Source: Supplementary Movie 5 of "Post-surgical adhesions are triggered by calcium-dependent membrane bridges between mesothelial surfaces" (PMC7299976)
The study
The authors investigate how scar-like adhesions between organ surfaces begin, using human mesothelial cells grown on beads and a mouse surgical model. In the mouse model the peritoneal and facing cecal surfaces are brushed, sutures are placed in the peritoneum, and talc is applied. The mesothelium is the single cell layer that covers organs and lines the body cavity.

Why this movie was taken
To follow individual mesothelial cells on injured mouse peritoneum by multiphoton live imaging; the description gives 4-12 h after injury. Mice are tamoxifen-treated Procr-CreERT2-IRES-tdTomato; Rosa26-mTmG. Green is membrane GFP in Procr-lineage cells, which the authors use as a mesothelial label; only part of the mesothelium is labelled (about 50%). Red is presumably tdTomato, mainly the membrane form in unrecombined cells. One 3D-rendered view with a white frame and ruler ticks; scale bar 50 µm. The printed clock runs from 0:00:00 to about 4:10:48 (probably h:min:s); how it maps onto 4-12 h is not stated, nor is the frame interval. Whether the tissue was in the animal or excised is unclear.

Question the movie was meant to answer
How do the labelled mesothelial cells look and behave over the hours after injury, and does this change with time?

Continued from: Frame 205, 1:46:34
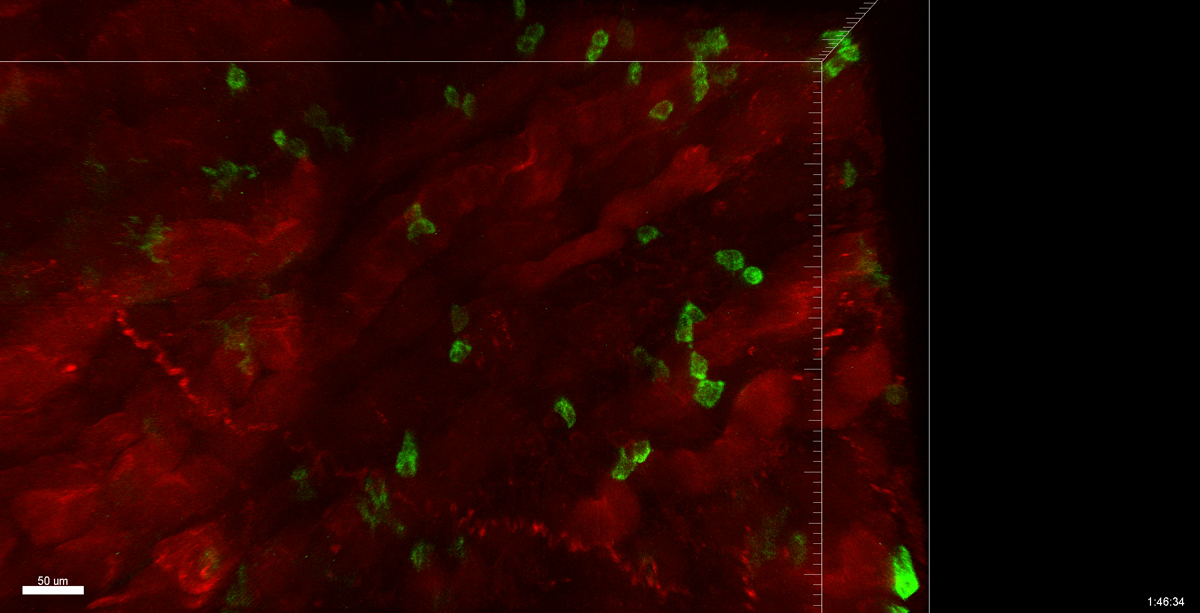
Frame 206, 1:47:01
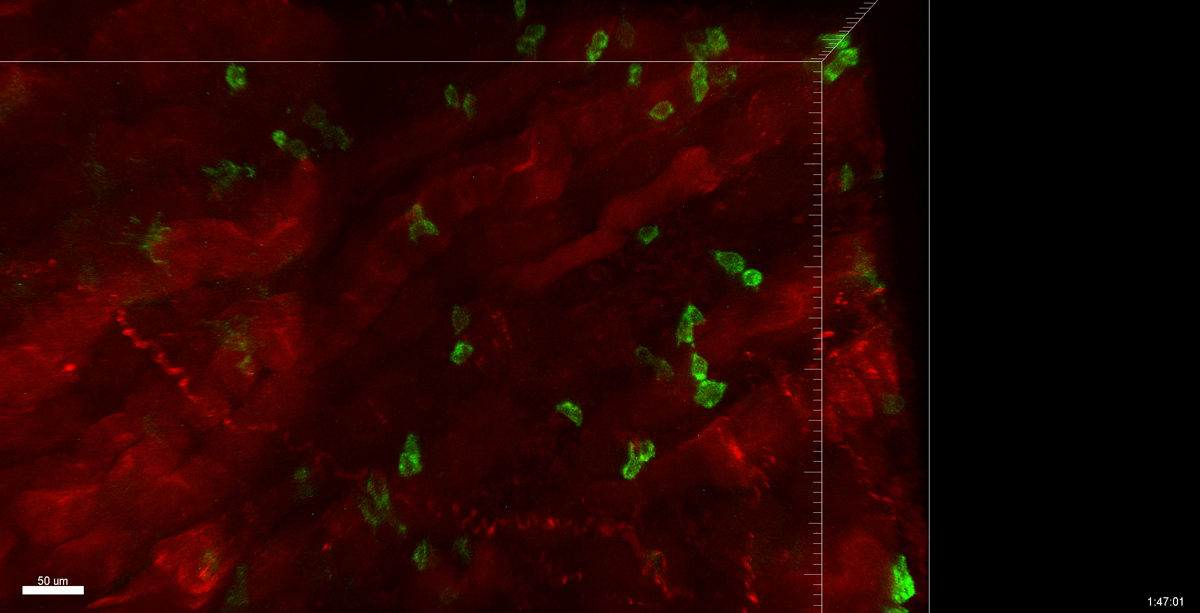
The tissue beneath the mesothelium gives way again, at some point in the three minutes since the last recorded volume. The broad bundle beside the chain's end cell loses its smooth, bulging outline and becomes a ragged mass crossed by a bright band. The bundle at the free edge breaks into bright, wavy stripes, and the rounded mass below the chain disappears from view. If these are muscle fibres, hypercontraction with membrane folding, perhaps after calcium entry through damaged membranes, would fit; I cannot see its trigger. That several bundles change within one interval suggests that the failure of one loads or releases its neighbours, or that all were strained together.

The chain moves only about a micrometre and keeps its contacts, again showing that the surface layer is partly uncoupled from the bundles. The touching cells over the vanished mass shift about 5–8 µm and become forked, probably bent or tilted as their support moves, though active reshaping is possible. The upper cell of the neighbouring pair tapers slightly. Faint, ragged labelled cells below the collapsing bundle vanish with it, more likely displaced in depth than dead.

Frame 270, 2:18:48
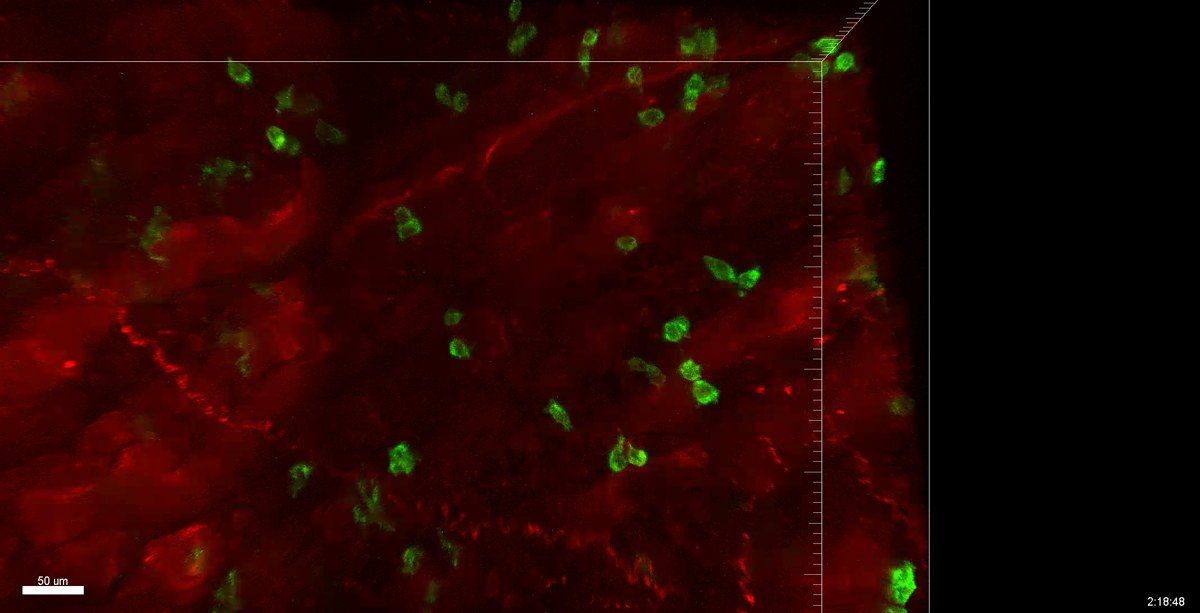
The labelled mesothelial cells are reshaping individually, some compacting while one respreads, so rounding is reversible here and not necessarily a step toward death. In the pair near the chain, the round lower cell turns angular by about 2:12 and extends a short tip by 2:18:48, while its still-touching partner narrows. The chain's upper cells draw together from about 33 to 23 µm long, and its broad end cell shrinks modestly. The forked cells also shorten gradually, mainly late, so tilt alone no longer explains them well. Actomyosin contraction and renewed protrusion probably drive these differences, although local strain may contribute. The chain's thin link lasts until about 2:12, then becomes barely detectable.

Beneath them, another tdTomato bundle collapses between about 1:53 and 2:03, leaving a bright, branched strand; the clubbed bundle becomes ragged but is still there at 2:15:49 and has largely disappeared by 2:18:48, within one sampling gap. Continuing muscle-fibre damage or retraction in depth fits. Overlying cells persist, drifting mostly by less than 10 µm and by up to about 17 µm below the chain, without clear independent crawling.

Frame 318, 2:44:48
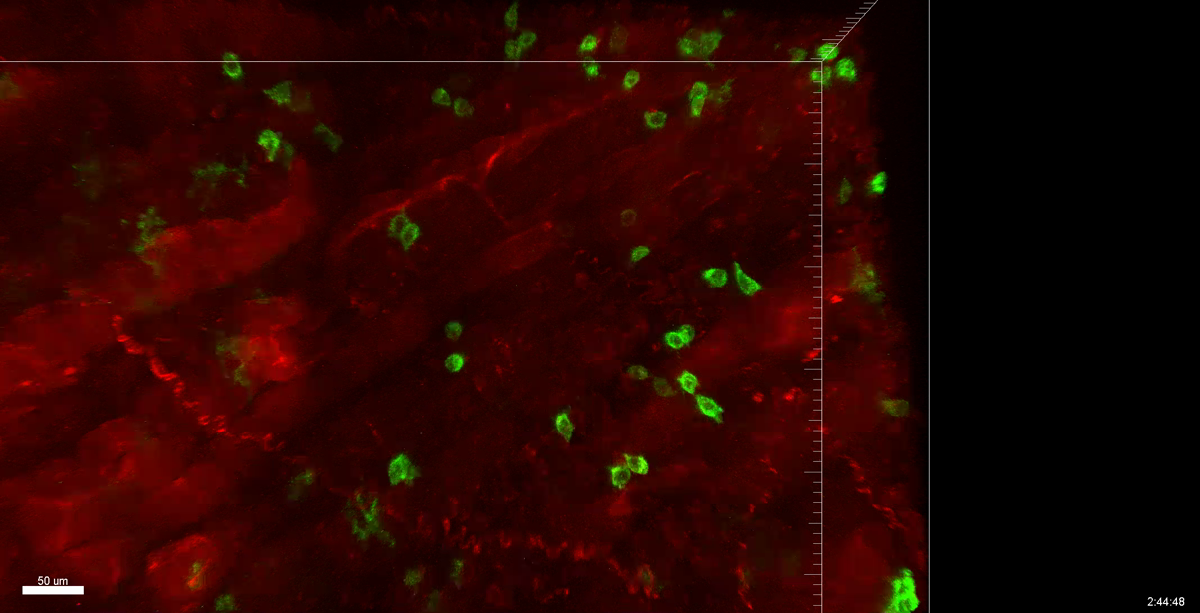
The labelled mesothelial cells keep switching between tapered and compact shapes, with neighbours doing opposite things, which tissue stretch alone would not readily produce. In the pair near the chain, the upper cell shortens from spindle to oval while the lower draws out to about 30 µm. Their contact opens by 2:27, nearly closes around 2:36–2:40, then opens again, so adhesion here is weak but renewable. The chain's end cell also tapers, while the forked cells round up yet stay touching. Local actomyosin contraction and protrusion probably drive this; dying cells would not be expected to re-extend.

One isolated cell above the pair shifts about 10 µm sideways and keeps that offset as several neighbours drift back, a tentative hint of crawling, though uneven strain remains possible.

Near the beaded strand, a wrinkled tdTomato bundle compacts into a bright, rounded mass, mostly after 2:32, consistent with another muscle fibre contracting. The ragged, fringed GFP-positive cell beside it barely moves.

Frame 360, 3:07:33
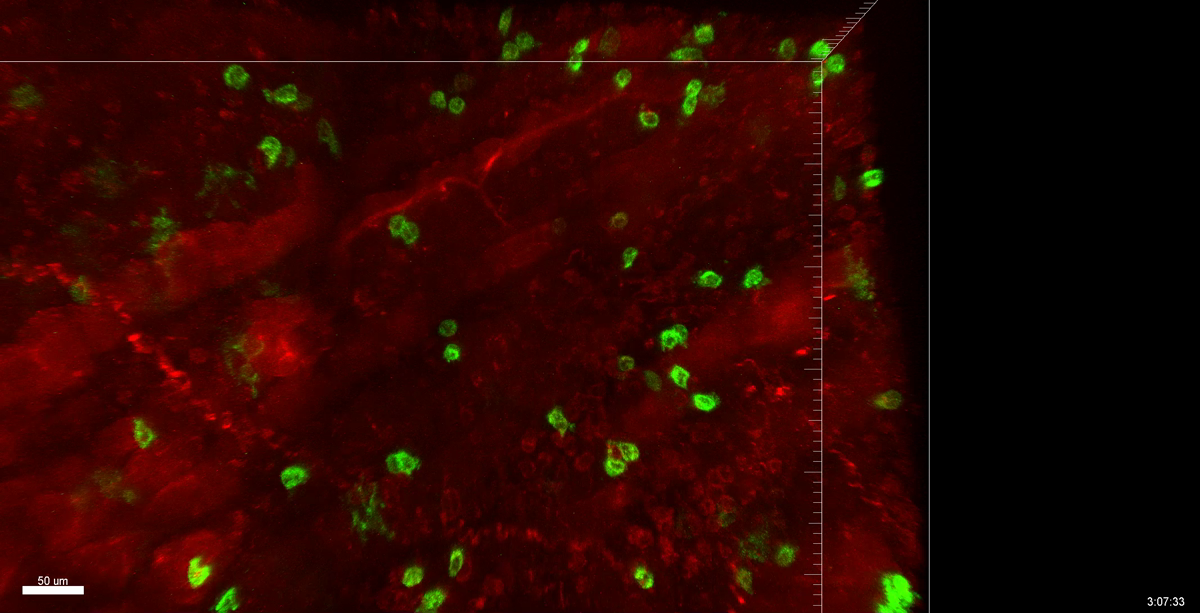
More of the labelled mesothelium is coming into the imaged depth on the side of the beaded strand, probably because the peritoneal surface there is rising or relaxing. Near the strand's lower end, a faint GFP-positive cell becomes a sharp ring by 2:56–3:00; others farther down sharpen with it, and a cell beside the strand brightens mainly after 3:03. These are the sites where labelled cells faded between about 1:15 and 1:27, and signal returns in place, so that fading was probably sinking or covering, not death. Depth therefore contributed to the sparse labelling I noted at the start.

Small tdTomato-outlined rings, about 10–13 µm across, also become more frequent below and around the chain, rising by roughly a third. Depth explains these less well, because the GFP-positive cells around the chain were already in focus and their number barely changes. The rings could be leukocytes settling there or unlabelled mesothelial cells that have rounded up.

The pair's long lower cell retracts within one three-minute interval, then shifts roughly 8 µm farther from its partner after 3:03, by crawling or local strain. The chain's end cell rounds up and nearly loses its neighbour. Cortical contraction fits both, while the ragged labelled cells stay ragged and in place.

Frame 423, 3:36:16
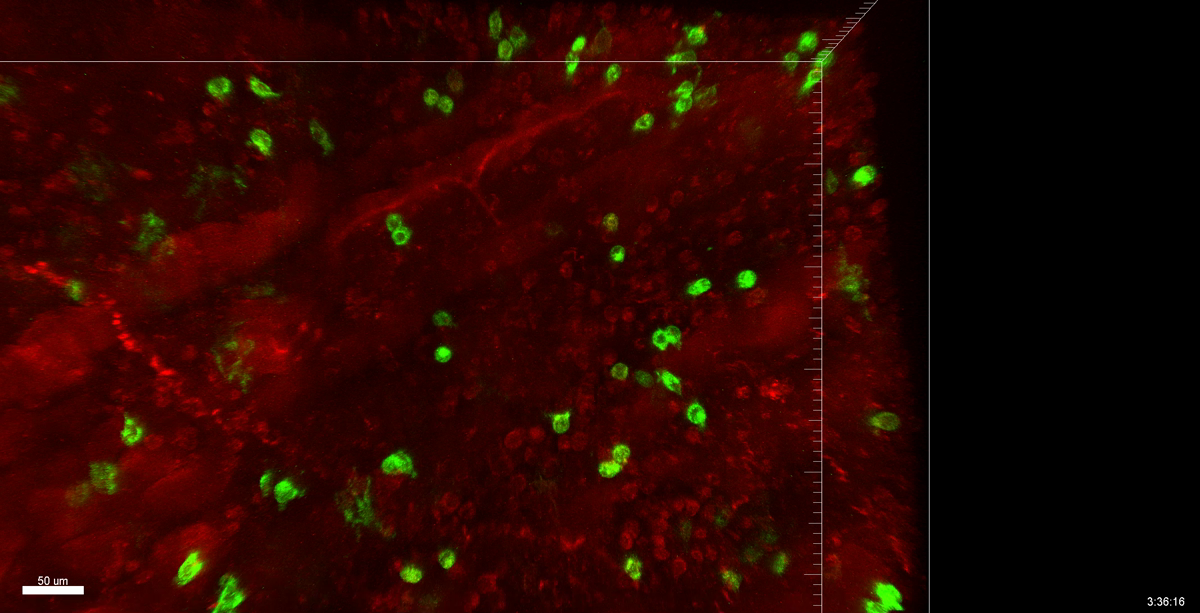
Small tdTomato-outlined cells are accumulating around the labelled mesothelial cells. Rings about 10–13 µm across have become dense below the chain and keep increasing steadily in the tissue around and above it, by about 40% over this half hour. A shift in imaged depth still contributes beside the beaded strand, where more of the labelled cells that had faded brighten again and the bundles dim. However, the rings around the chain increase among GFP-positive cells that were already in focus and whose number stays at about a dozen. This weakens my suggestion that they are unlabelled mesothelium and makes leukocyte recruitment likelier, though I cannot see them arrive or identify them. In other work, macrophages from the peritoneal fluid settle on mesothelial injuries within minutes and neutrophils follow after about 40–60 minutes (PMC8160448), so either type is possible.

The labelled cells remain active without spreading. Of the two cells above the chain, one bears a short tail around 3:17 and the other a tail of about 15 µm at 3:31; both are compact again within about five minutes. The chain's end cell meets its neighbour around 3:17, then separates again. The formerly forked cells compact into a tight, rounded pair. Local contraction with brief protrusion and unstable adhesion fits, and most displacement is still shared drift of up to about 10 µm.

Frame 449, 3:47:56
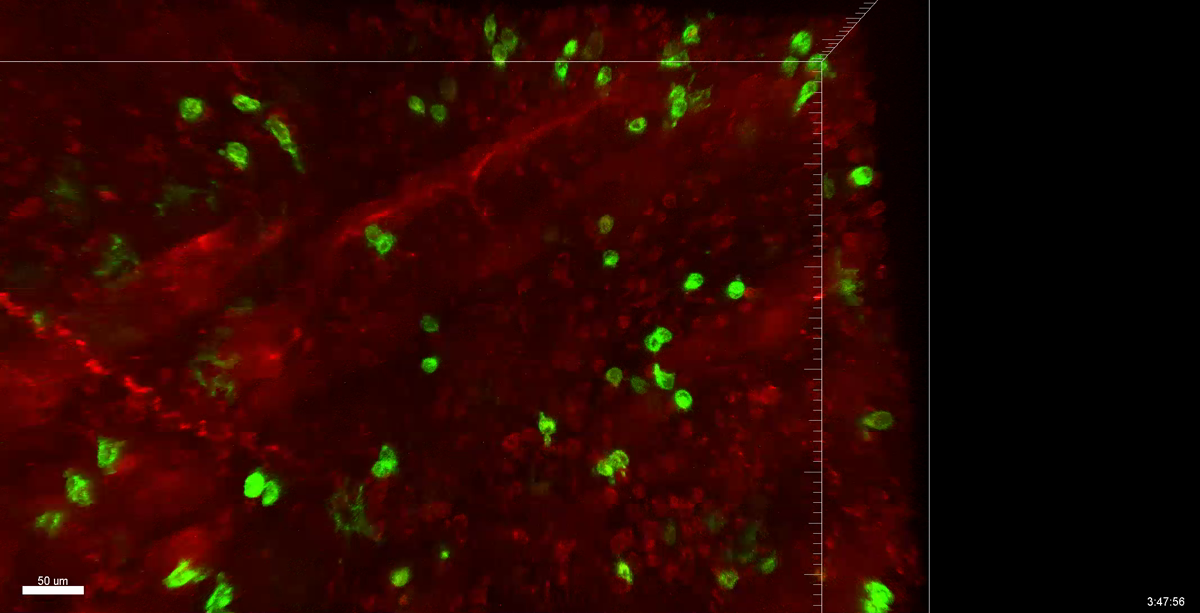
The peritoneal surface makes another late, shared slide while individual mesothelial cells keep reshaping. Nearly all of it falls after about 3:43: labelled cells and tissue beside the beaded strand travel roughly 30–40 µm together, but those around the chain move only about 5–10 µm. A nearby bundle straightens and then brightens in the same period, so tissue strain or muscle movement is a better explanation than migration.

The chain's end cell closes on its neighbour before most of this slide, their centres going from about 35 to 24 µm apart, so contacts are still renewable. A cell to the side of the chain extends a tail of about 12 µm by 3:47:56. In the touching pair beyond the strand's lower end, one cell brightens and enlarges, briefly turns pointed, then rounds, suggesting contraction as well as a shift in depth. A small labelled cell beyond them shrinks from about 15 to 7 µm between two volumes while rings beside it stay visible; fragmentation or detachment is possible, but so is local sinking.

The small tdTomato rings are no more numerous than before, around the chain or below it. They look blurred at 3:47:56 because a newly displayed volume starts soft, not because the cells have changed, so their accumulation appears to have paused.

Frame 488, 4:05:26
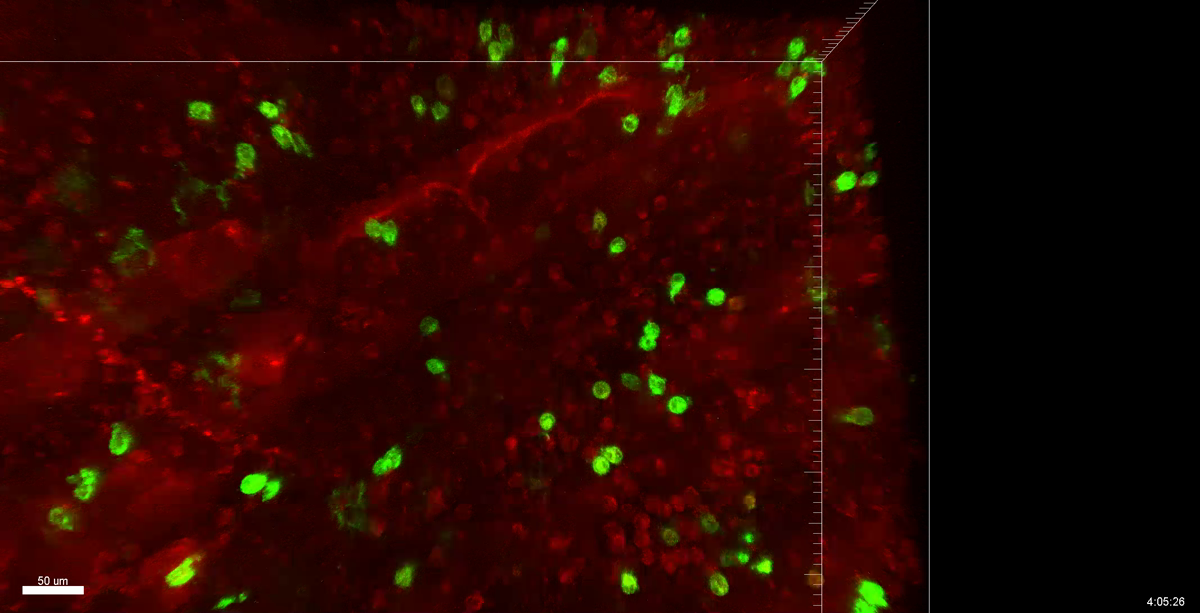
Small tdTomato-bearing cells persist in the injured peritoneum in fairly steady numbers. The crowded rings below the chain, about 10–13 µm wide, look much the same from 3:51 to 4:05, and those around and above it increase by perhaps a tenth. Others lie beside the beaded strand as its row loosens into scattered beads. Leukocyte accumulation remains the likeliest explanation, but most of it had happened earlier. Small depth shifts continue: three GFP-positive cells near the strand dim together at 3:53:46, then recover.

The small labelled cell beyond the strand also fades in that dip and leaves only a faint haze to 4:05:26 while its neighbour recovers. This makes fragmentation or detachment more plausible, but the haze also fits a cell pushed below the focus.

The other labelled mesothelial cells keep contracting and protruding. The cell beside the chain retracts its 12 µm tail, and the pair below parts slightly around 3:53–3:59, then touches again. Near the free upper tissue, one cell moves about 10 µm beyond its neighbours' drift toward a shortening spindle, mostly by 3:57; pulling or local strain could explain this as well as crawling. No cell visibly flattens to restore a sheet.

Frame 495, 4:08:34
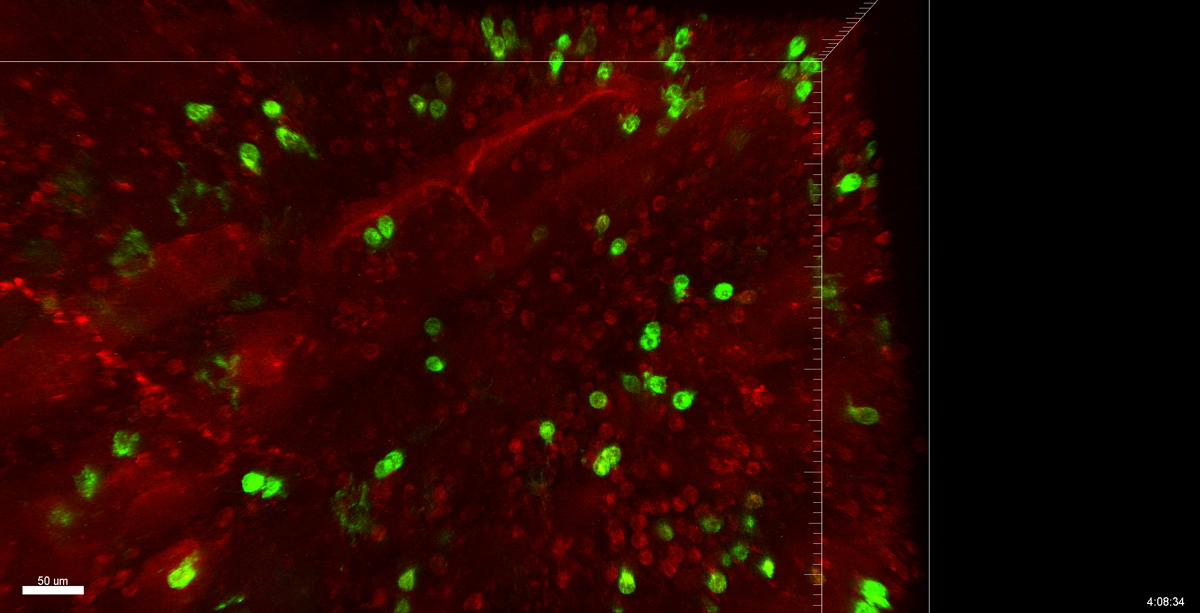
Some labelled mesothelial cells are moving and rounding individually between successive volumes. The tissue looks unchanged until about 4:07:41, then differs at 4:08:07, so these changes span one sampling gap of roughly three minutes. A round cell beside the chain shifts about 8 µm one way while the chain's end cell and an upper neighbour move 5–7 µm the other way. The tissue itself drifts by only a few micrometres, so shared drift cannot explain this. Cells pivoting on weak attachments, local strain or crawling could, though the speed is high for ordinary mesothelial crawling.

The tailed cell above the chain draws in its tail, and the pair below overlaps into one oval outline. The pair beside the long fibre instead rounds and narrows its contact, so contraction and adhesion still differ between neighbours. Ragged GFP-positive cells barely move, suggesting firmer anchorage or death in place.

Three cells near the beaded strand dim together again, favouring a reversible depth shift over loss. The tdTomato rings keep the same number across the step, about 90 around the chain; they only look crisper because the previous volume was first shown softened. No new leukocyte arrival is seen here.

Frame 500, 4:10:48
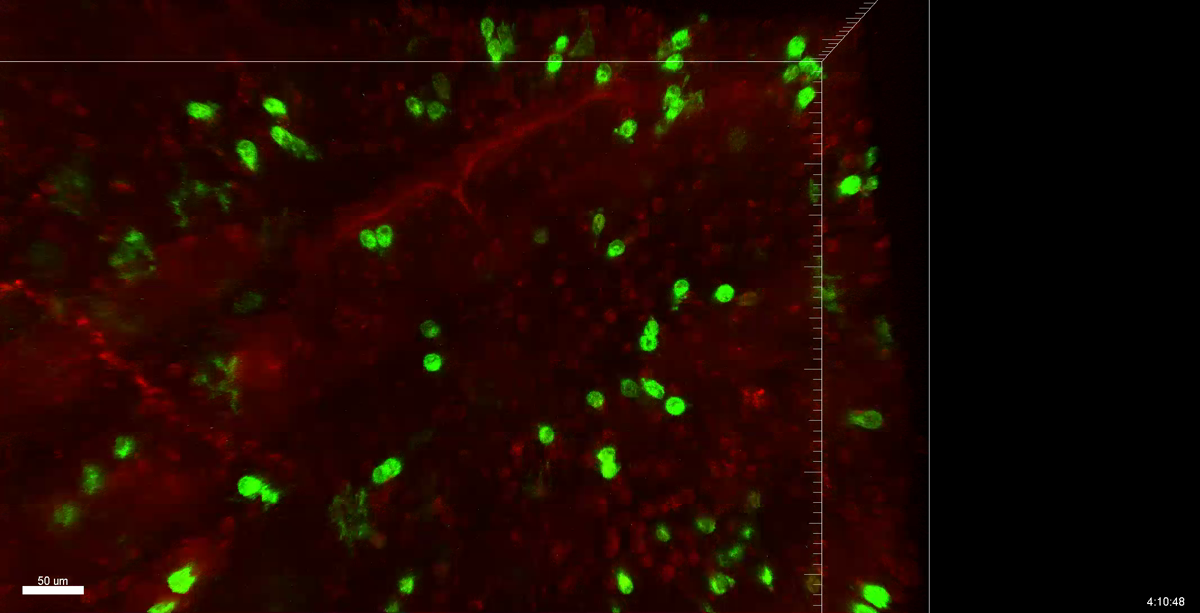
The labelled mesothelial cells end the movie still contracting and turning about one another, with no sign of a restored sheet. In the pair beside the long fibre, one cell moves about 8 µm and its partner about 5 µm while they keep contact, so the pair swings from oblique to level, which fits weak, pivoting adhesion or uneven local strain. A pair below the chain turns from a diagonal oval into two stacked lobes. The chain's end cell moves 8–10 µm, back against its previous step, so this is wobble on a loose attachment or local strain rather than directed crawling. In the bright pair beyond the strand, the smaller cell narrows and draws partly away. Ragged cells stay in place, again suggesting anchorage or death.

The tdTomato rings and fine fibre detail fade everywhere at once only because this last image is coarsely redrawn; it says nothing about leukocytes leaving or fibres moving.

Across four hours, the labelled population rounds up. The share of nearly circular cells rises from about a third in the first half hour to more than half after about 3:10, with most of the change after about 2:30, although individual cells reverse course and keep making and withdrawing short tails. Shared tissue drift explains most displacement; sustained migration or progressive spreading is not evident.

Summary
The mesothelium is a single-cell lining whose barrier depends on flat cells, junctions and attachment to the underlying matrix. Here its Procr-lineage cells, outlined by membrane GFP, begin mostly angular or elongated, some joined in pairs and a chain (0:00:00). They ride on moving tissue, sampled about every three minutes, while tdTomato-bearing bundles, probably muscle fibres, repeatedly collapse (notably 0:38–0:41, 1:44–1:47, 1:53–2:03). Individual cells extend and withdraw tails, and contacts open and re-form: the chain parts at about 0:50 and rejoins by 1:21. Actomyosin contraction, renewed protrusion and weak adhesion probably drive this. Despite these reversals, the net change is toward rounding. There is little change in average shape until about 2:15–2:30; by 3:10–3:25 more than half of the cells are nearly circular, against about a third at first, and the chain has become separate cells or touching pairs. Small tdTomato-bearing cells accumulate from about 2:40 to 3:40, then level off. Sustained migration and re-formation of a sheet are not evident.

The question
Partly answered. The labelled cells change with time: angular, partly connected cells persist through 1:46:34, then become mostly rounded and less connected (3:07:33, 4:10:48). Individual cells reverse course, so rounding is a population trend, not a fixed path. Displacement is mainly shared tissue drift, with occasional individual shifts and short tails.

The movie does not establish the cause, whether rounded cells are dying, or whether they would form adhesions. Depth shifts alter which cells are visible: several cells beside the beaded strand fade at about 1:15–1:27 and return at about 3:00–3:36. Unlabelled mesothelium is hard to follow, and there is no uninjured control. Contact with a facing organ surface cannot be assessed.

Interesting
First, the bundles beneath the mesothelium crumple, recoil and brighten for hours. This could be delayed muscle-fibre injury that also strains the lining. I am confident of the movement, moderately so of muscle damage. Calcium imaging, a muscle marker and a membrane-integrity dye, with and without brushing or sutures, would test it.

Second, tdTomato-outlined cells about 10–13 µm across roughly double around the chain between about 2:30 and 3:40, while the GFP-positive cells in the same tissue stay at about a dozen. That favours recruitment over exposure by depth there. Cavity macrophages and neutrophils are both known to settle on mesothelial injuries (PMC8160448), but rounded GFP-positive cells are only slightly larger, about 13–15 µm, so unlabelled mesothelium remains possible; my confidence is moderate. Macrophage, neutrophil and mesothelial labels would decide.

Third, ragged GFP-positive cells stay nearly fixed while neighbours round up (1:46:34–4:10:48). They may be firmly spread mesothelium, dying cells, or a deeper Procr-lineage type such as fibroblasts; my confidence in any one is low. Mesothelin or keratin, PDGFRα and basement-membrane staining, plus a live death dye, could separate these.

